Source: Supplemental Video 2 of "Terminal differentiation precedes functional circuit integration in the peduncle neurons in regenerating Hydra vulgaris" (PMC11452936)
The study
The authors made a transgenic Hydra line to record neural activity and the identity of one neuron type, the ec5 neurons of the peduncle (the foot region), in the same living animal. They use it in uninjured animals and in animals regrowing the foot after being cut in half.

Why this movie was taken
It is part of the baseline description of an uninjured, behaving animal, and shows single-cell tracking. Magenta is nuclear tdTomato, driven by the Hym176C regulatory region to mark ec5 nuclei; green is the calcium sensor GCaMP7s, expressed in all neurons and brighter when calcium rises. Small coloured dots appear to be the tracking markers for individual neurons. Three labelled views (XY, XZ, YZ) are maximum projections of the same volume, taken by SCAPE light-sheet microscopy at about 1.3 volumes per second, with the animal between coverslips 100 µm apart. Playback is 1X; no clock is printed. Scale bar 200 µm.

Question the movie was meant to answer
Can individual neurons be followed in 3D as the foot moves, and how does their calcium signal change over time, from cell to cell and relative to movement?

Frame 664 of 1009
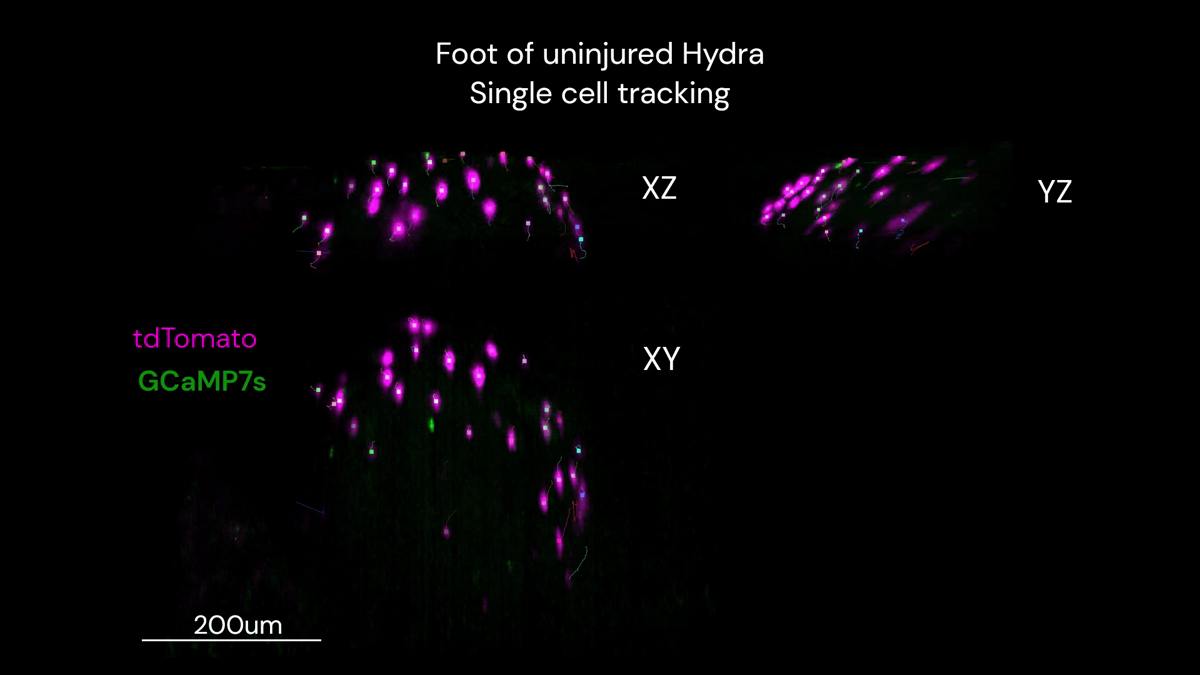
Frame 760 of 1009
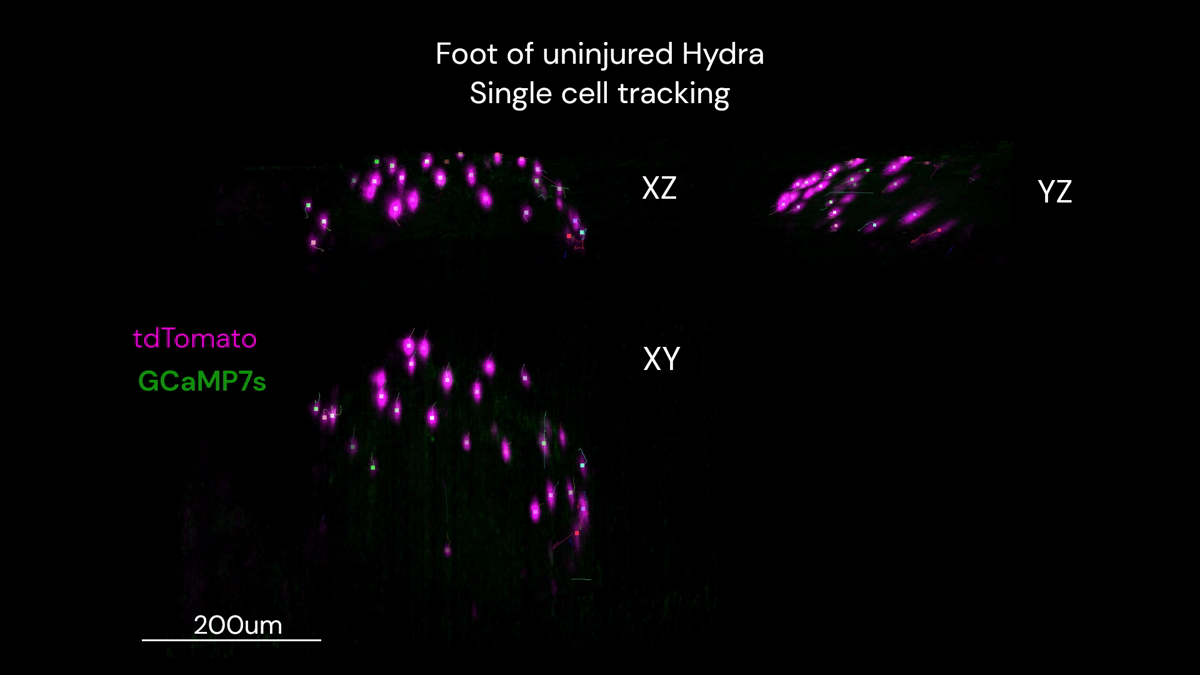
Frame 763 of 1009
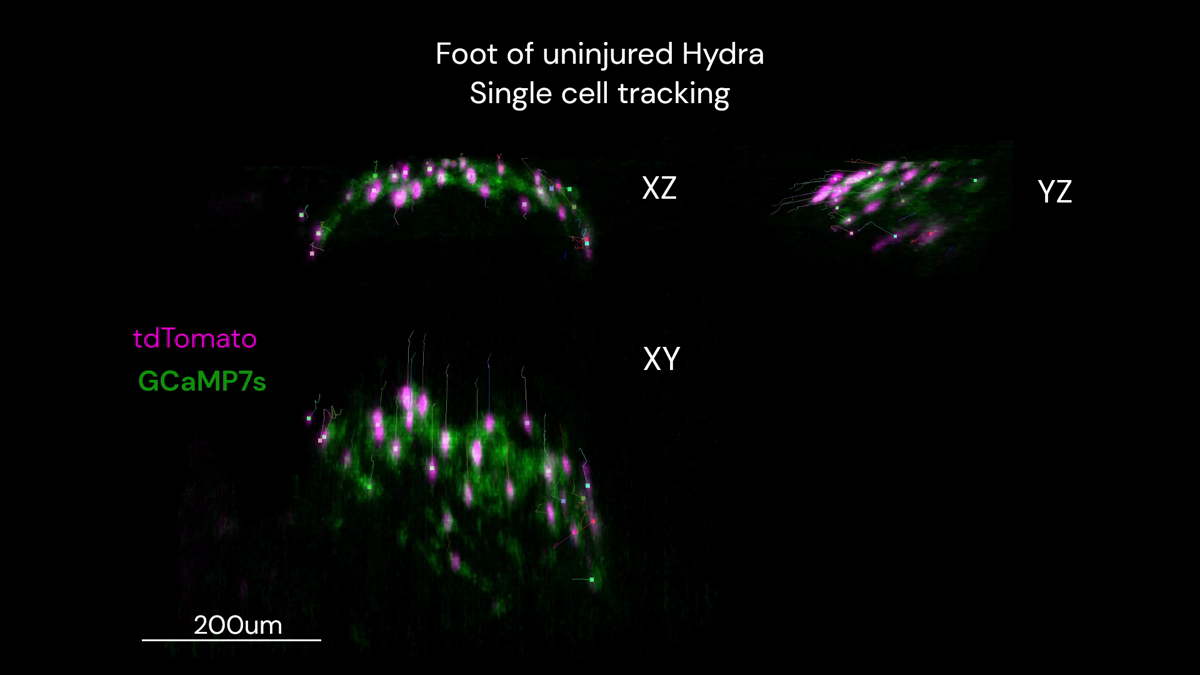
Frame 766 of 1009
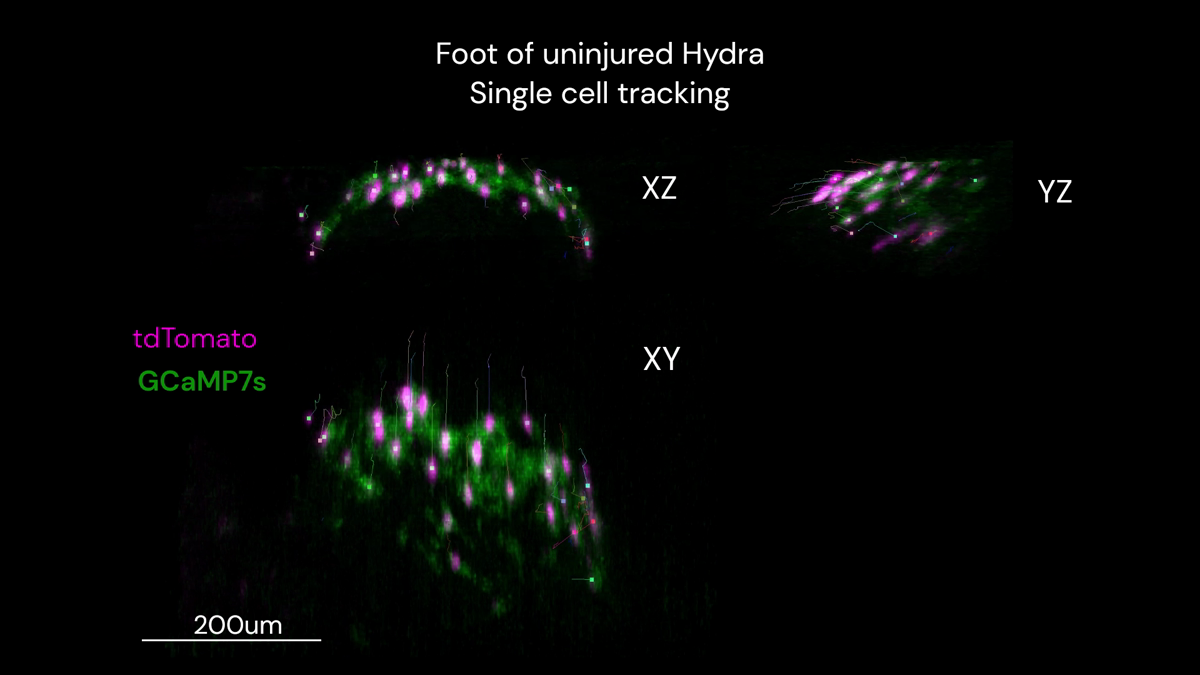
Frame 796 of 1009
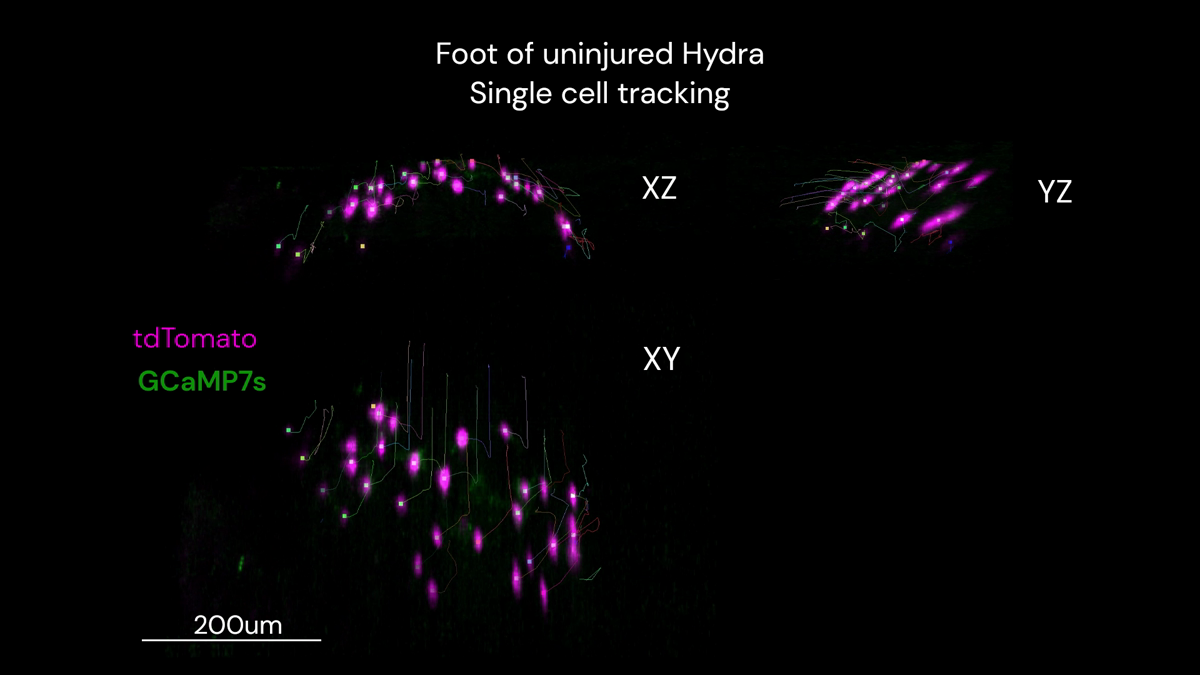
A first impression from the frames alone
The same tdTomato-negative mid-foot cell seems to light up repeatedly while the foot is extended. Seen: a spindle-shaped GCaMP7s signal without visible tdTomato sits just behind one midline ec5 nucleus at 634-664 and fades around 692. A weaker signal is back at about the same offset from what looks like the same nucleus at 844-922, and again at 1009. The burst at 763 and a large roll lie between, so a fixed tissue offset suggests one cell active in several bouts. Each bout is in extension, plateau or slide, with ec5 calcium low. Inference: a neuron out of phase with the burst circuit, possibly one of the rhythmic nets known from other work to be active outside contraction bursts. The earlier notes treated these as separate spots. The match was made by eye from selected frames.

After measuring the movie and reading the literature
One unmarked foot cell lights up repeatedly
In one resting Hydra, a single foot cell lacking the ec5 marker switched its calcium signal on in six clear bouts, one of them during a contraction, so it is not simply active when the foot is extended, and what kind of cell it is remains untested.

What this recording cannot settle comes first: the identity of the cell, and whether the behaviour occurs in another animal. One cell in one Hydra was counted, and nothing wider is claimed.

In the resting foot, ec5 neurons light together in contraction bursts and are nearly dark between them. The first reader noticed a green cell without the red ec5 marker behind one midline ec5 nucleus and suspected a single cell returning in several bouts.

That holds. I followed the nucleus through Video 1, the same recording without overlays. The neighbouring spot stands far above five null windows in the periods the reader named (79 against 3-4 at 634-692; 27 against 3-5 at 844-922), keeps nearly the same place before and after the 763 burst, and has almost no red.

The timing story holds only in part. Of six clear bouts, five come with low ec5 calcium, but one (367-382) lies within a contraction episode. During the first and longest extension the cell is nearly silent (3% of volumes, against 69% and 92% later), so extension alone does not switch it on. Four of six bouts do begin while the foot is re-lengthening, which favours a movement-linked neuron; against that, the first lengthening gives only a weak flicker, the long bright bout comes with almost no movement, and speed does not correlate (-0.06). I did not test the onset alignment against chance.

At the 337 burst onset there is no spot, and at 763 no added rise, though the second test is weak. Not joining the burst is different from firing in antiphase to it.

Membership of a synchronous net was tested against only one other unmarked cell, followed less securely. It is active alone at 205-334, covaries at 580-757 (r 0.78, mostly a shared slow rise) and is unlinked after 900. That leans against a synchronous net but does not exclude one.

Depth is the main caution. After about 634 the spot lies near the top of the volume, so brightness may be partly clipped. It also switches at 478-484, lower in the volume, and is missing at 200-260 when the neighbouring nucleus is deep.

Nematocytes express a similar reporter in related animals and stay bright for 30 s to minutes (PMC10907378). This fits the long bout and not the two of 5-7 s. A lone neuron remains possible.

The source text does not describe this cell and Fig. 2 plots cells it calls ec5; one trace with a similarly timed bout cannot be mapped to a cell. What is new is a modest record: six bouts of one unmarked cell, measured against foot length and ec5 calcium.

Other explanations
(a) Neuron linked to re-lengthening: about 15%. FOR: 4 of 6 bouts begin during re-lengthening; 3 of 4 lengthening episodes hold a clear bout. AGAINST: the first lengthening shows only a weak flicker; the long bright bout 580-742 (peak at 658) has almost no movement; the 901-991 bout accompanies slow shortening; linear correlation with speed -0.06. Alignment of onsets against chance not tested.
(b) Member of a synchronous rhythmic net (RP1/RP2), the first reader's idea: about 10%. FOR: ec5 low in 5 of 6 bouts; r 0.78 with the second unmarked cell at 580-757. AGAINST: that cell is active alone at 205-334; no wider set of cells seen lighting with the target in the crops examined; 1 of 6 bouts lies inside a contraction episode.
(c) Depth clipping as the whole cause: about 5%; it may well change brightness after about 634, when the spot (zS 17) is near the top edge (row about 8). AGAINST: at 478-484 it switches with zS 22, and at 200-260 N is deep (46) yet the spot is absent. zS 49 at 366-382 is less secure because green surrounds it then; depth at 260-333 and 576-633 is unreliable.
(d) Different cells at one place: about 6%. The fixed offset argues against it; continuity through the bursts was not seen.
(e) ec5 or ec1A burst-circuit cell: about 4%. No spot at the 337 onset and no added rise at 763, though the latter test is weak.
(f) Overlay artefact: excluded, since it is in the overlay-free Video 1.

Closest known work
Nearest: PMC10907378 (passages opened): whole-body GCaMP7s/tdTomato Hydra; nematocytes express the reporter, are very bright and stay on 30 s to minutes. Same: bright, long-lasting signals from cells other than spiking neurons. Differs, and left as new: a record of six bouts in one ec5-marker-negative peduncle cell set against foot length and ec5 calcium.
PMC8144215 (passages opened): one neuron subset, one coactive circuit; ec5 and ec1A drive contraction; cites Dupre and Yuste's CB, STN, RP1, RP2 and 'Others', so active cells outside the burst circuit are expected. No such foot cell in the passages read.
PMC11452936 (source, opened): see above.
PMC8528277, PMC7452734, PMC8324302, PMC3882753: search abstracts only, not opened. Dupre and Yuste's original paper was not found by the search, so it was not checked.

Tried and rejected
Automatic point-set tracking failed across contraction onsets (a check returned nothing); replaced by hand anchors plus nearest-peak tracking, checked by eye in 40 crops. 'On whenever extended': rejected (3% on at 121-333; r with position -0.18 after frame 364, though +0.25 over all quiet volumes). 'Follows lengthening speed': linear r -0.06, but not rejected for onsets (4 of 6). 'Synchronous with a second unmarked cell': pooled r 0.08, but 0.78 at 580-757. Contamination of N: N does not rise at 634-692. Depth clipping as full cause: rejected for the 478-484 step, left open as a modifier. Movie 6 surveyed; no cell could be matched. Videos 4 and 5 not opened.

